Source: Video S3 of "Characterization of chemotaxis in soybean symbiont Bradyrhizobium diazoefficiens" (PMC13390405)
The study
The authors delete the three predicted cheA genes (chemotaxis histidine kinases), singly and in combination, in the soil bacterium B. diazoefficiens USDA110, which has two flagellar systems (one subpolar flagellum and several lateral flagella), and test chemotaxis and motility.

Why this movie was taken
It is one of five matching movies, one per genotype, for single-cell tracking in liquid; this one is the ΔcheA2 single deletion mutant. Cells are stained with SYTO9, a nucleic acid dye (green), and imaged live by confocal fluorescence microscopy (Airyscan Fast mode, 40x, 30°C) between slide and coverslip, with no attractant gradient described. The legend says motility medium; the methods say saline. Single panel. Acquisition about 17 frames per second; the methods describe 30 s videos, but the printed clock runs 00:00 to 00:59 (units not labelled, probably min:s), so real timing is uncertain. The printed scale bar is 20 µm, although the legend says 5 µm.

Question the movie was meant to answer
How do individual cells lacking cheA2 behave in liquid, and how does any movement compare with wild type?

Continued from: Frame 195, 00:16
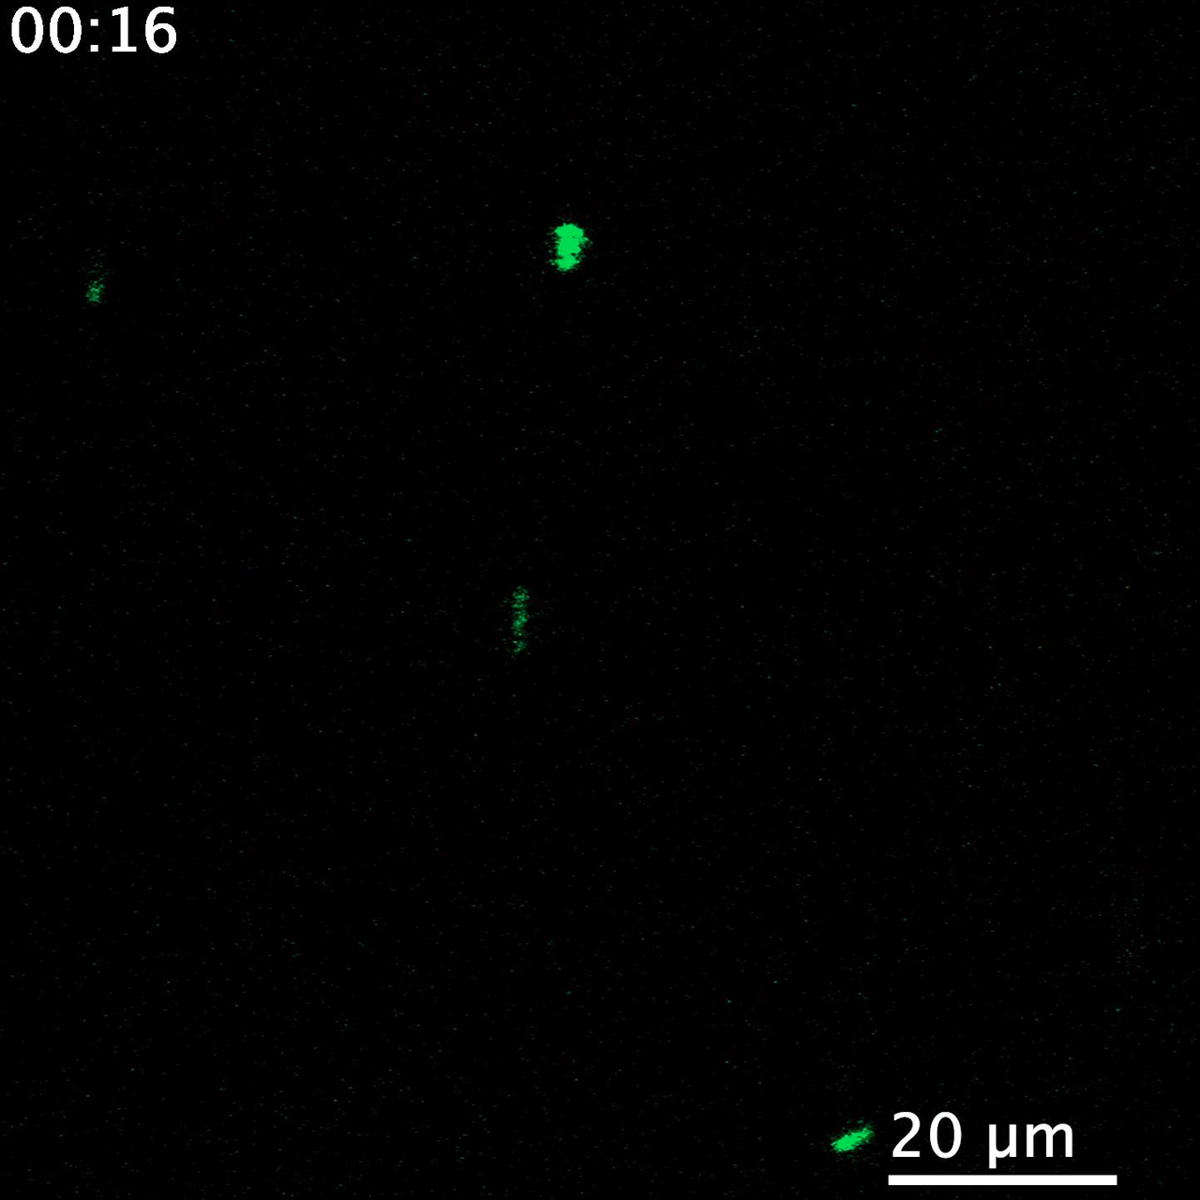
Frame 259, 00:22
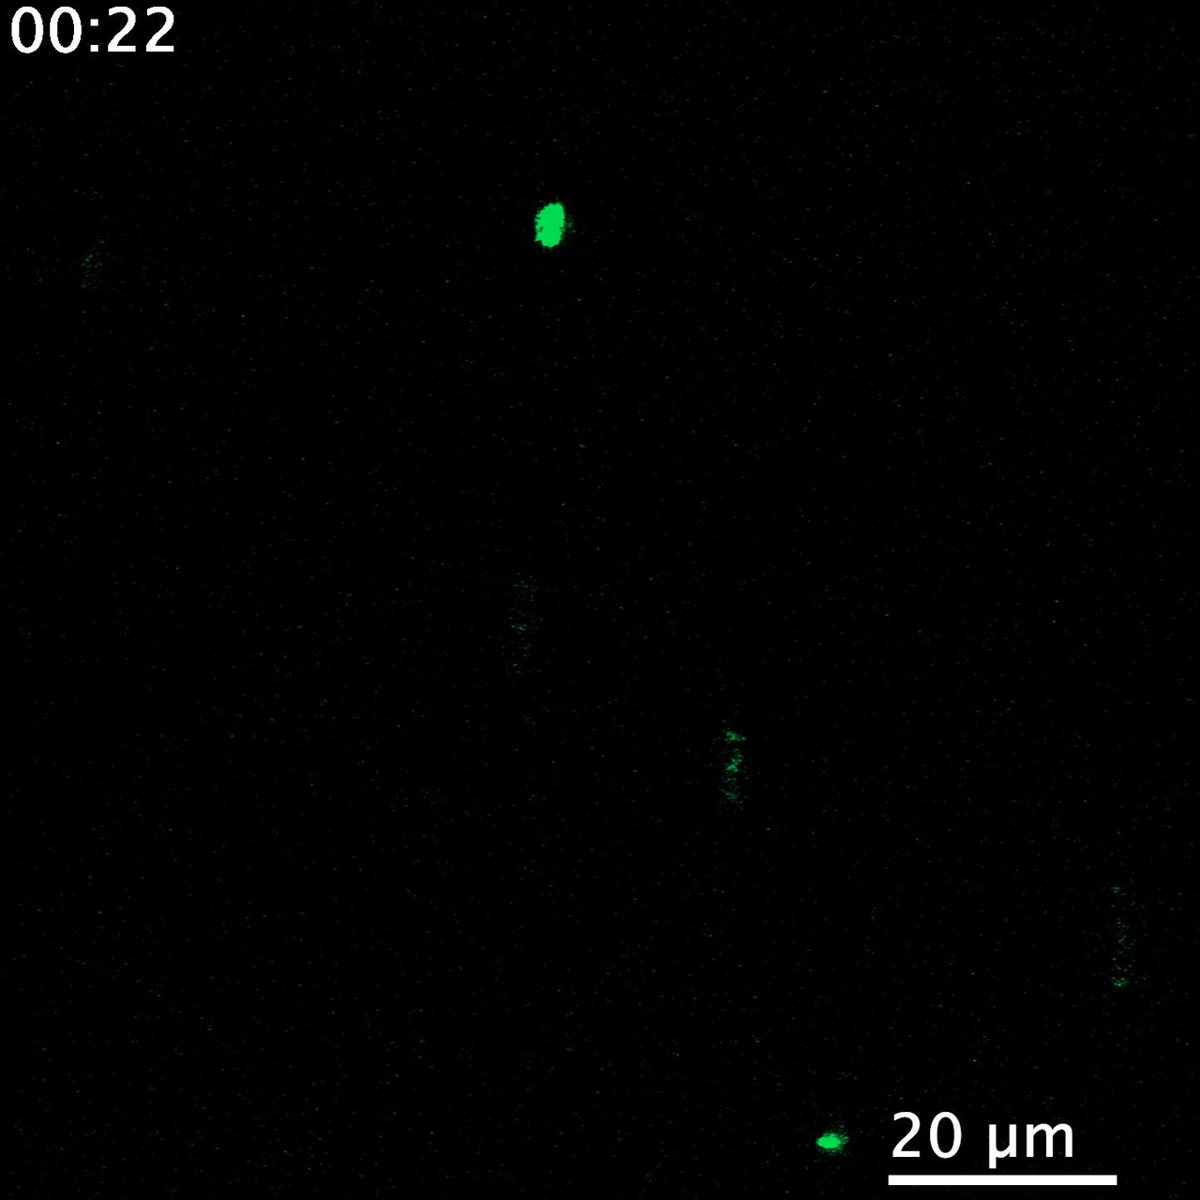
The cells that stay in view are still diffusing without a run, and this longer interval weakens the case for weak propulsion. Over about 6 s by the clock, the originally banded cell ends only about 2.5 µm from its start, the compact neighbour and the formerly faint cell about 2 µm, and the near-focus rod well under 1 µm. A passive, micron-sized rod would be expected to move 2-3 µm, so the earlier quick steps did not add up to sustained travel.

The banded cell, about 10 µm long at the outset, briefly contracts to 2.8 µm while staying bright, then varies between 3.5 and 4.8 µm, which makes a filament very unlikely. Meanwhile the near-focus rod fades and stretches to about 9 µm.

A new cell appears near mid-field within the last second or so, far from any edge. It probably arrived from another depth, faster than its neighbours usually come into focus. Vertical swimming is possible, but with no track it could equally be passive movement.

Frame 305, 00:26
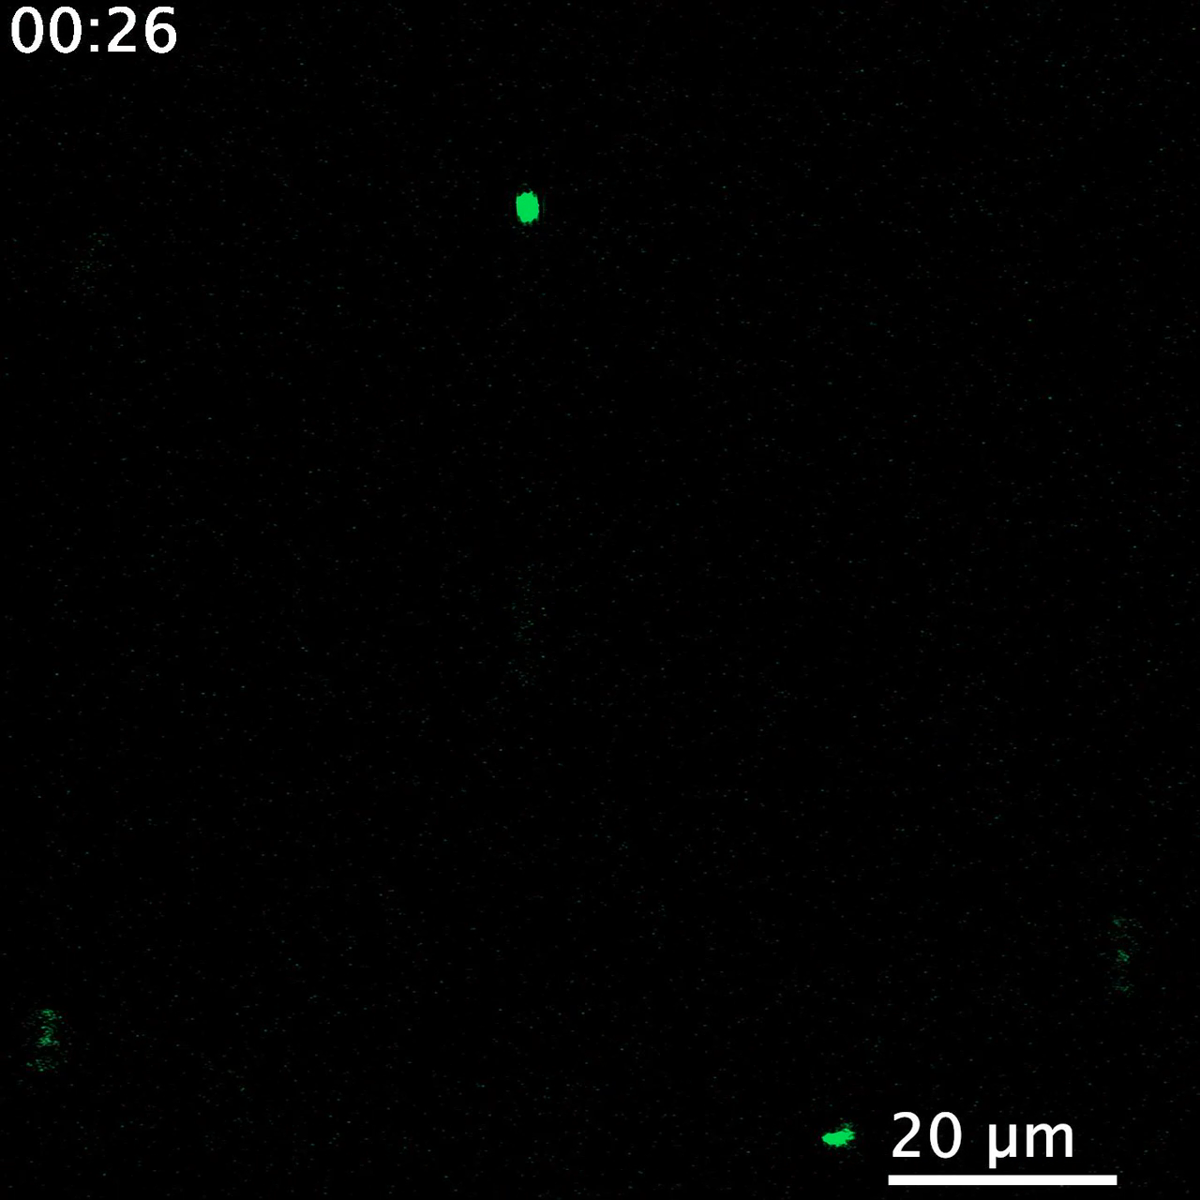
Another ΔcheA2 cell is now clearly swimming, confirming that losing CheA2 does not abolish propulsion. The cell that had just appeared near mid-field can be followed almost continuously to a point about 65 µm away near the edge. By the clock it averages about 18 µm/s, with its fastest stretches near 22 µm/s, and travels more than 20 times the Brownian distance while its neighbours shift less than 3 µm, which excludes flow. This corrects my earlier caution that it might have arrived passively.

The swimmer bends its path smoothly by some 50° over roughly a second and keeps moving throughout, then partly straightens, so nothing here looks like a stop, reversal or abrupt tumble. It sharpens twice and blurs twice, so it weaves through the focal plane and its true speed is probably somewhat higher. The bend could be a motor-driven turn, drag near the glass or thermal reorientation; wild-type *B. diazoefficiens* also swims in straight lines, open curves and circles (PMC4823718). CheA1 or CheA3 may still steer. The passive majority probably have inactive or absent flagella rather than a defect shared by every cell; only wild type can show whether that fraction is unusual.

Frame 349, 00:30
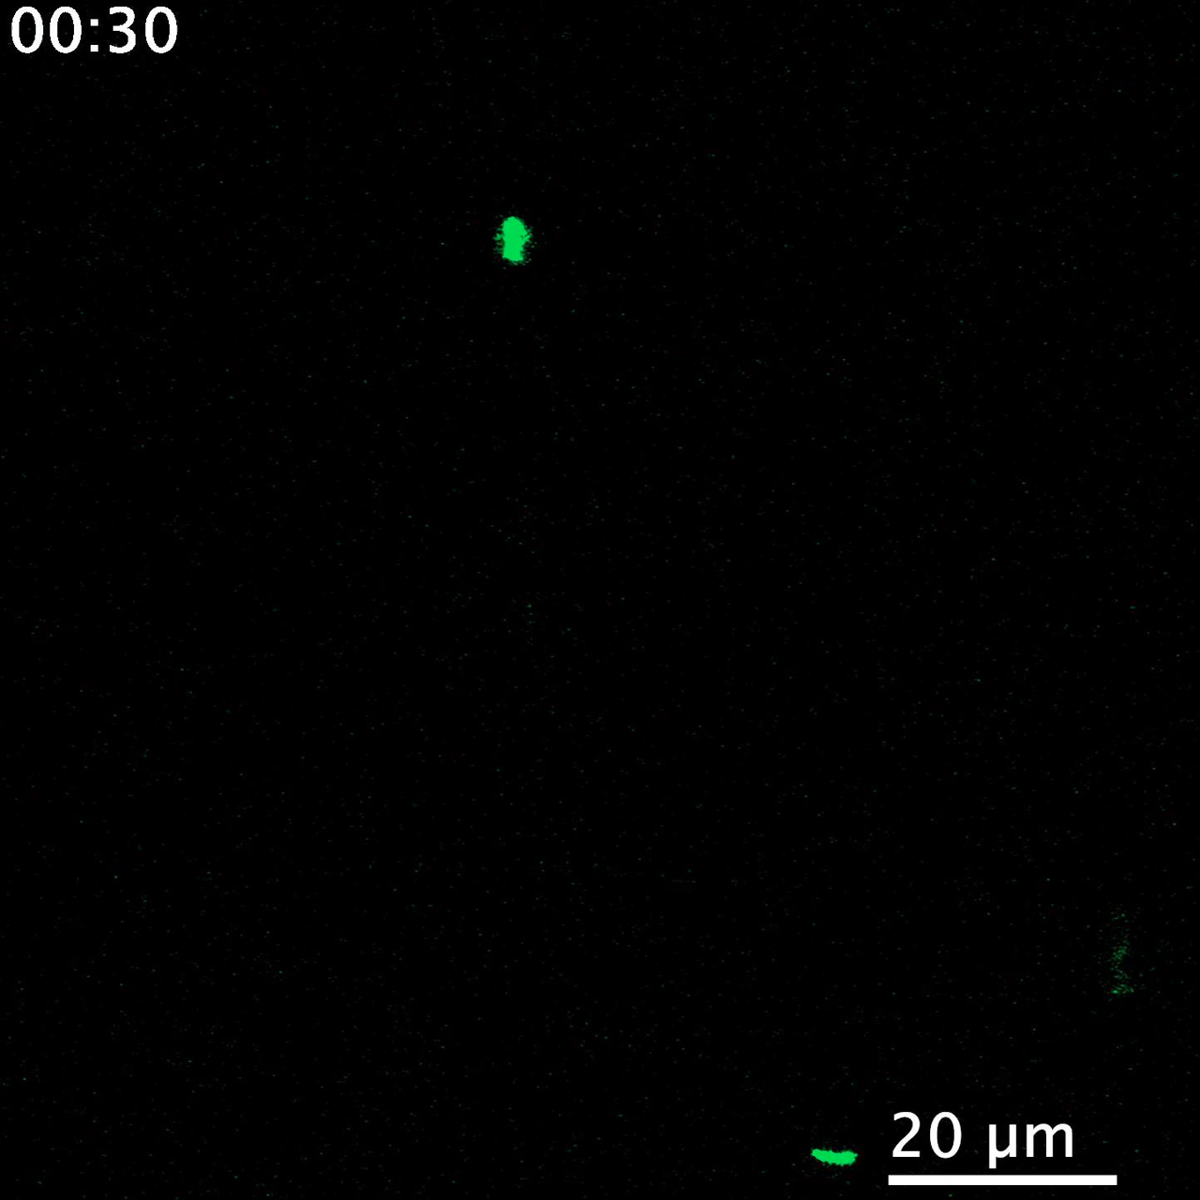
The swimming ΔcheA2 cell leaves across the edge of the field almost at once, and no other cell takes up a run. A sixth of a second after its last full view its body is cut by the edge, about 4 µm farther on, and then it is gone. That step is about 22 µm/s, so it departs at full speed rather than stopping or fading out of focus. It does not visibly come back, so whether it can reverse or turn repeatedly remains unknown.

The bright cell, probably the originally banded one, jitters by around 1 µm for over two seconds, then moves about 3 µm one way in the last 1-1.5 s. Its whole body shifts, so stretching from defocus alone is insufficient. That is about twice the Brownian distance, leaving weak motor activity possible, but at 2-3 µm/s it is far slower than the swimmer. The sharp rod near the opposite edge creeps about 1.7 µm roughly the same way, while the faint cell on its side hardly moves, so some local drift could contribute.

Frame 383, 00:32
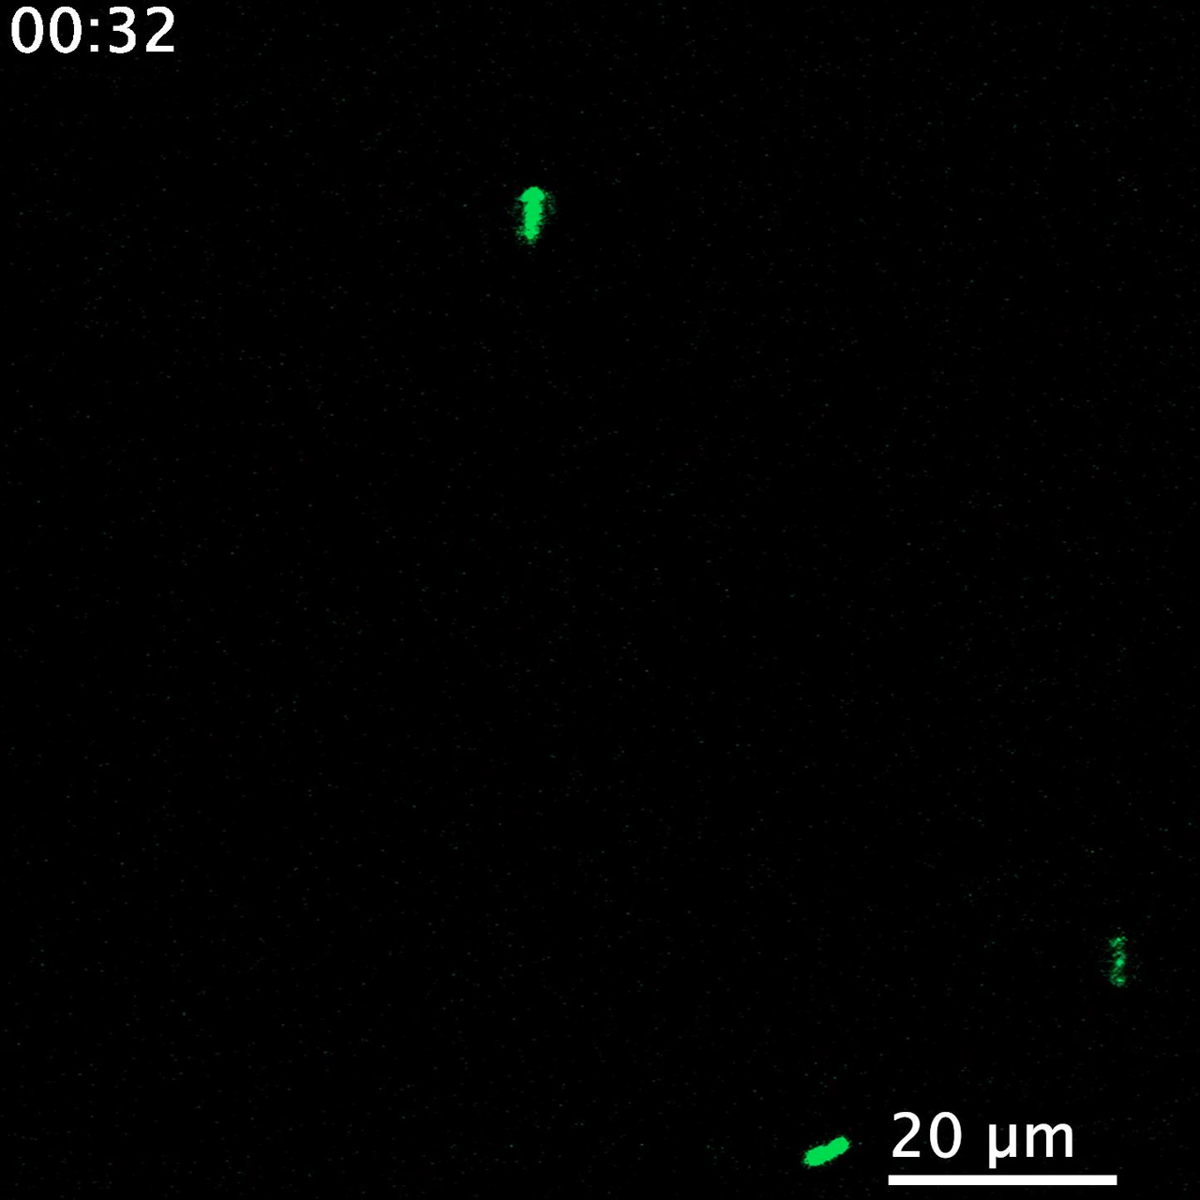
The cells go back to passive jostling, with no new swimmer and no run. The bright cell moves another 2.8 µm, but unevenly: it holds still, shifts about 1.5 µm in roughly a third of a second, then wavers sideways while creeping onward. That is somewhat more than the Brownian expectation for about 2 s, so a weak or intermittent motor remains possible. At about 1.5 µm/s, though, it is roughly ten times slower than the swimmer. Its outline also narrows and lengthens slightly, so a change in depth or tilt may add to the apparent shift.

The sharp rod swings its long axis by about 30° in roughly a second while its centre moves only about 0.8 µm, as thermal rotation of a free rod would produce without flagellar thrust. It is therefore not rigidly stuck to the glass. The faint cell dims, then brightens and shortens from about 7.5 to 4 µm as it approaches focus, ending near where it began. These differing displacements weaken the local drift I suggested earlier.

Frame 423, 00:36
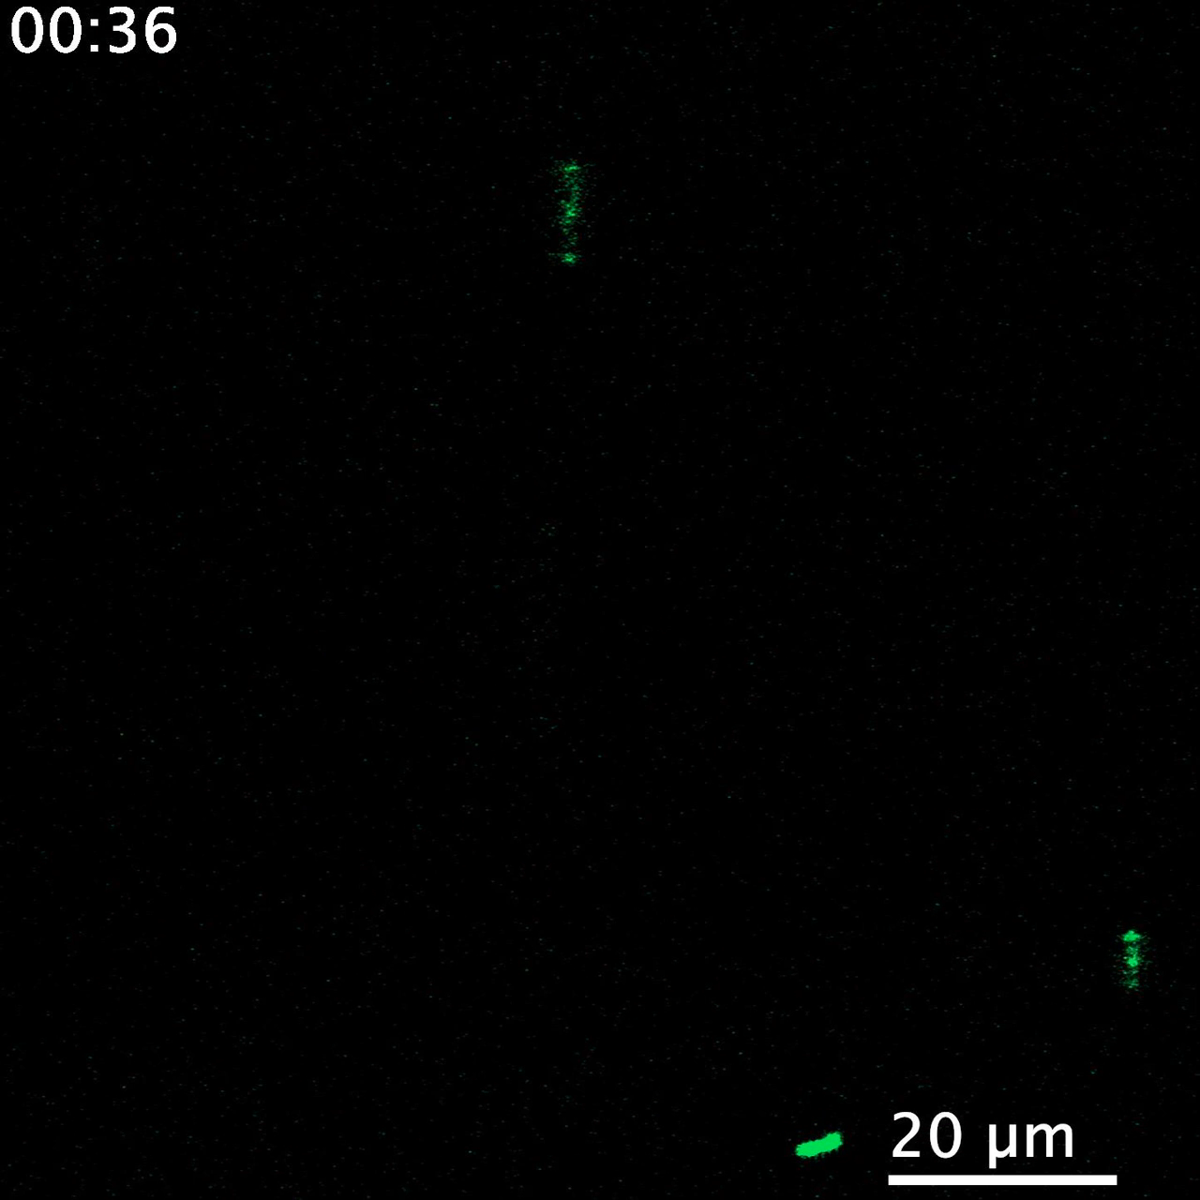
The cells still show no flagellar run, and the two that move most now do so together, so slow local flow is a stronger explanation than weak motors. The bright cell jitters by about 1 µm at first, then shifts about 3.5 µm sideways in 1.5-2 s, with 2 µm of that in the first half-second or so. The faint cell first goes about 2.5 µm the other way, then doubles back about 3.5 µm alongside it. Each is roughly twice the Brownian expectation, but far below the swimmer's pace. I dismissed local drift too readily before: the sharp rod, rocking by about 20-30°, makes the same out-and-back excursion on a smaller scale, about 1.4 µm out and nearly 1 µm back. Slower liquid near the glass would produce that, if it lies there. Coincidence remains possible.

The bright cell also fades abruptly and stretches from about 5 to 9 µm within roughly a second, while the faint cell brightens slightly at the end. That is again depth change rather than growth or bleaching, and says nothing specific about CheA2.

